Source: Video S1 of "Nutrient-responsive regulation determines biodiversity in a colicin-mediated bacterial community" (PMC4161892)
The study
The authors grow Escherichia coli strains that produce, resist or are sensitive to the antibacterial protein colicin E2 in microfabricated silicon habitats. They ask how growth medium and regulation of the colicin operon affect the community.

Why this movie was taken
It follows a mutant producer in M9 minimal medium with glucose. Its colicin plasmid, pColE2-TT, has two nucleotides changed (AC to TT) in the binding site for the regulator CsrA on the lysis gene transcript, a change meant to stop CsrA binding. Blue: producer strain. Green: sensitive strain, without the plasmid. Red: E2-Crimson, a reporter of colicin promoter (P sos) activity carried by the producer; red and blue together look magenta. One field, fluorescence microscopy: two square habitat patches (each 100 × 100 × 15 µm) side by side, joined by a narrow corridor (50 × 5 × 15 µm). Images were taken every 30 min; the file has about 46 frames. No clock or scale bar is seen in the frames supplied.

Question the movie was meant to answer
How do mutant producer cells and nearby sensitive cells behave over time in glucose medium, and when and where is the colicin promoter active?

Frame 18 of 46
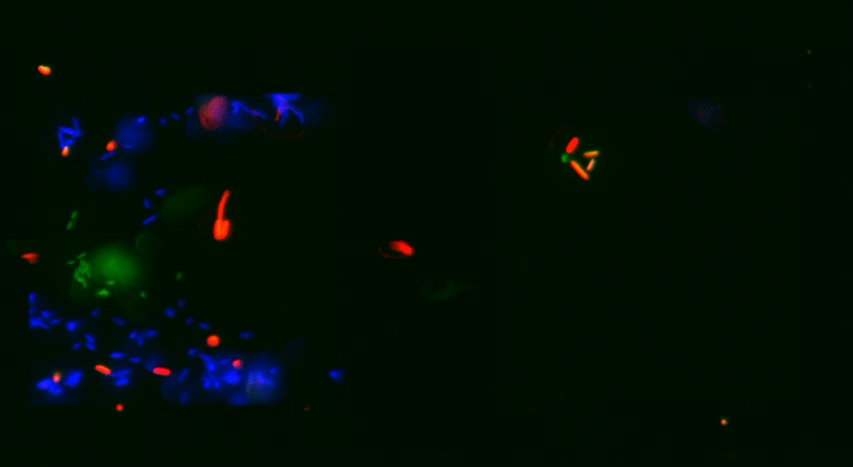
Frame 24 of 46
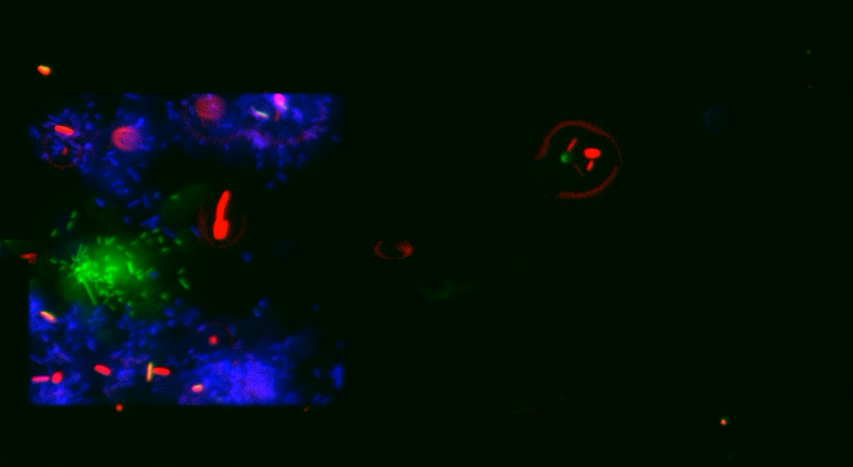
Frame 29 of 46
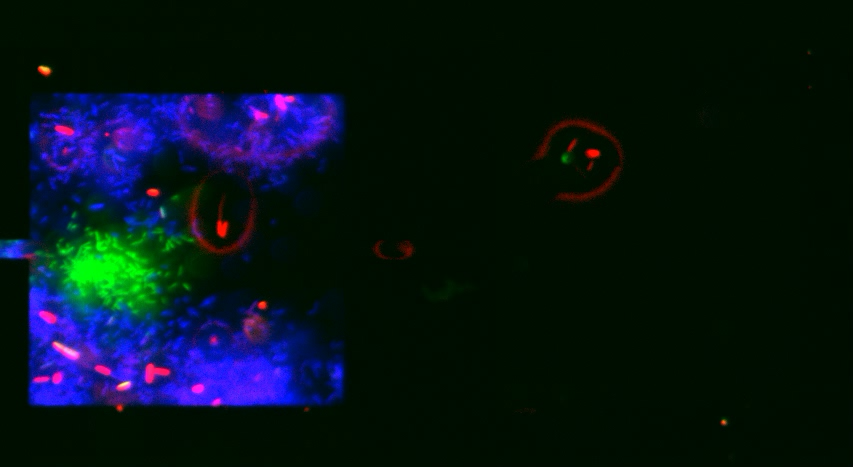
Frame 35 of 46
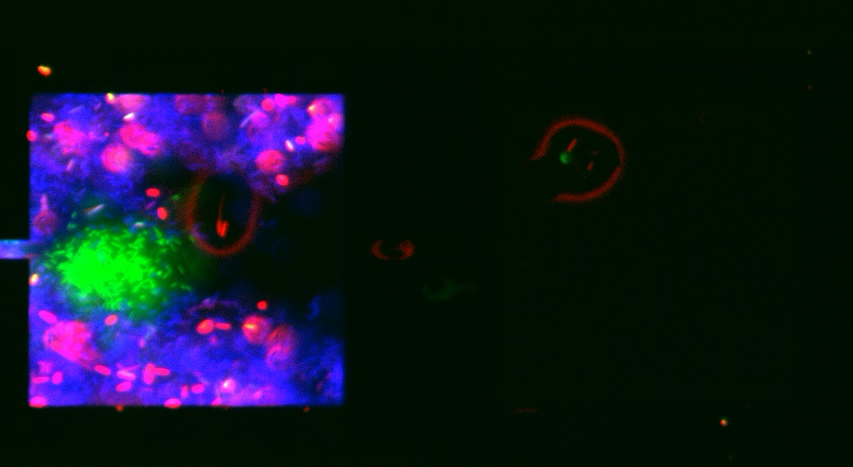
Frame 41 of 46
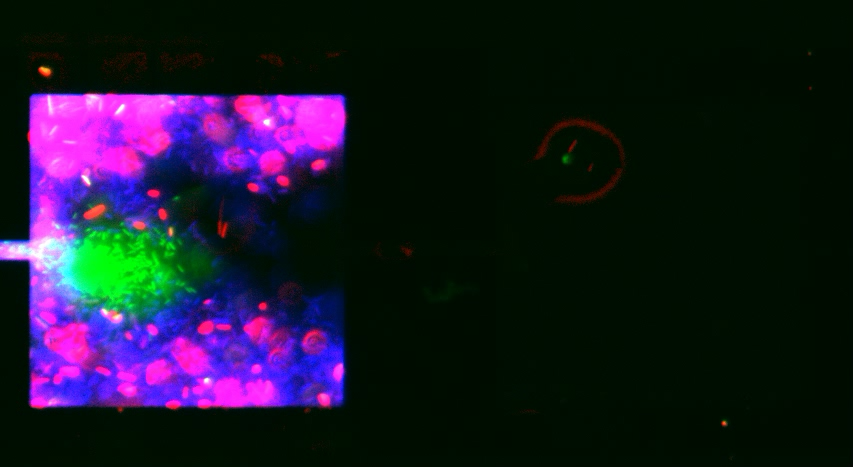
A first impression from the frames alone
E2-Crimson rings move outward, stop, and differ in size with their source. Seen: the central ring is roughly 14 µm wide near frame 21 and about 22 µm wide by frames 29–35, then stops growing. The ring around a single lower-group cell is about 13 µm across, the neighbouring group's ring about 26 µm, and the upper-wall arc spans about 50 µm. The corridor cell's arcs stay within the narrow corridor. The rings strengthen while their cells dim. Inference: a fixed optical halo should have one size and dim with its source. A front that stops at a source-dependent distance suggests released protein or lysate precipitating, binding a surface, or collecting at the edge of extruded material such as DNA or envelope debris. If colicin is held there too, release would be local, which could help explain why nearby sensitive cells keep growing. Defocus at different depths could also change ring size.

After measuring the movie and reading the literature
Lasting fluorescent rings around dying toxin-making bacteria
In one movie, all four isolated, in-focus toxin-making E. coli that lost their red signal gained a faint red outline about 5-6 micrometres away that lasted for hours, while three equally bright cells that kept their signal had no clear outline; what the outline is made of is unknown.

Colicin E2 leaves its producer when that cell lyses. The paper uses this movie to show that producers freed from CsrA control lyse readily in glucose. It may also show where some released reporter goes. Only one movie exists, without depth stacks or labels for DNA, membrane or colicin, so composition and cause are untested.

The outlines are real and appear at nine sites. All four isolated, in-focus cells that lost signal gained one: at frame 22, 15-23 of 24 sectors showed a ring. Two lost it abruptly, with the ring in the same interval; two faded gradually. Of five bright undimmed cells, three were clean (1-7 of 24) and two lay in a crowded corner and could not be read. Three debris spots scored 0-1.

Some measurements go against a simple rule. Two out-of-focus cells dimmed without a visible ring. At three sites (corridor, group and central filament) a faint arc came before the recorded dimming. Saturation could hide early leakage, and the early central halo may be optical.

The first reader's 'moves outward, stops, and differs with source' needs trimming. Single-cell rings grew by less than 1 µm and the group's by about 2 µm. The central ring did expand further, by about 2 µm after the drop, and the upper-wall arc by about 5 µm as more cells turned red. Median distance to the nearest source axis was 5.5-7.8 µm in four measured sources, while centre radius ranged from 5.7 to 15 µm. Much of the size difference is therefore source shape, although the search windows were bounded.

A halo alone is unlikely: the group ring rose from 31 to 74 while a remnant fell from 239 to 107 and a green cell stayed near 100. Filled discs argue against a strong edge filter, but clipping could hide weak fluorescence inside.

The best explanation is retained lysate, on a wall or at the edge of expelled debris. This is inferred from persistence, since free protein would disperse in seconds. A device interface remains possible. Nothing here shows that colicin is held locally or that sensitive cells are spared; the only green cell inside the group ring was already not dividing.

Fig 6C plots the cells' intensity loss, and its t3 panel contains a very faint arc that the text read does not mention. Figs 4 and 5 show no ring. The nearest paper opened reports extracellular CFP with DNA after explosive lysis in Pseudomonas; the gap and hours-long outline are what remain new. Decisive tests are fast unsaturated z-stacks, DNA and membrane dyes, DNase, a lysis-gene deletion and labelled colicin.

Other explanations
1. Optical halo or reflection: for, similar stand-off in 4 sources, faint arcs before recorded dimming at 3 sites; against, 3 of 3 interpretable undimmed bright cells and 3 of 3 debris spots lack rings, and the group ring gains while the remnant fades. ~10% as main cause; may explain the early central halo.
2. Defocus: for, defocused cells give 10-µm filled discs; against, rings are thin and surround sharp sources. ~3%.
3. Processing/display scaling: for, unspecified MatLab script, clipping, shared brightness fluctuations; against, filled discs survive and remnant and green references do not rise with the ring. Weak signal inside rings may be hidden. ~7% as sole cause.
4. Bubble, lid contact line or other device interface collecting protein: for, persistence, open left side of the group outline, absence at the 2 out-of-focus cells (other depth); against, separate onsets at separate cells. ~10%.
5. Solute-driven transport then adsorption: a physical variant of the best explanation, not separable here.
6. First reader's front that stops at a source-dependent distance: central and upper-wall outlines do expand, but single-cell rings barely do, and most size variation is source shape (n=4 measured).

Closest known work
Nearest: PMC4834629 (opened, keyword passages): explosive lysis in P. aeruginosa, with extracellular CFP co-located with released DNA. Same: cytoplasmic protein stays near a lysed cell. Differs: species, lysis system, rapid round-cell explosion. Left as new: a thin outline separated from the source by a gap and lasting hours, for colicin-type lysis.
PMC7372221 (opened, keyword passages): colicin E2 self-lysis scored by PI and GFP; no ring in passages read.
PMC4353708 (opened, keyword passages): single-cell colicin E2 expression; no ring in passages read.
PMC5157957 (not opened; title/abstract only).
Seven searches, titles and abstracts of open papers only; videos of those papers were not seen.

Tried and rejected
Ring onset always at dimming: rejected; 3 sites show faint arcs earlier and 2 defocused dimming cells show none. Outlines never cross: not kept; the upper-wall arcs start as two with an inner limb at f18-20 and later blur together, only the group joins cleanly. Exclusion of cells inside rings: slight blue dip at UL1, none clear at low; unproven. Mass balance: impossible, saturated. Protection of sensitive cells: the one green cell inside the group ring does not divide even before the ring. Errors corrected: first corridor crop, first debris coordinates and truncated control printout, all rerun.

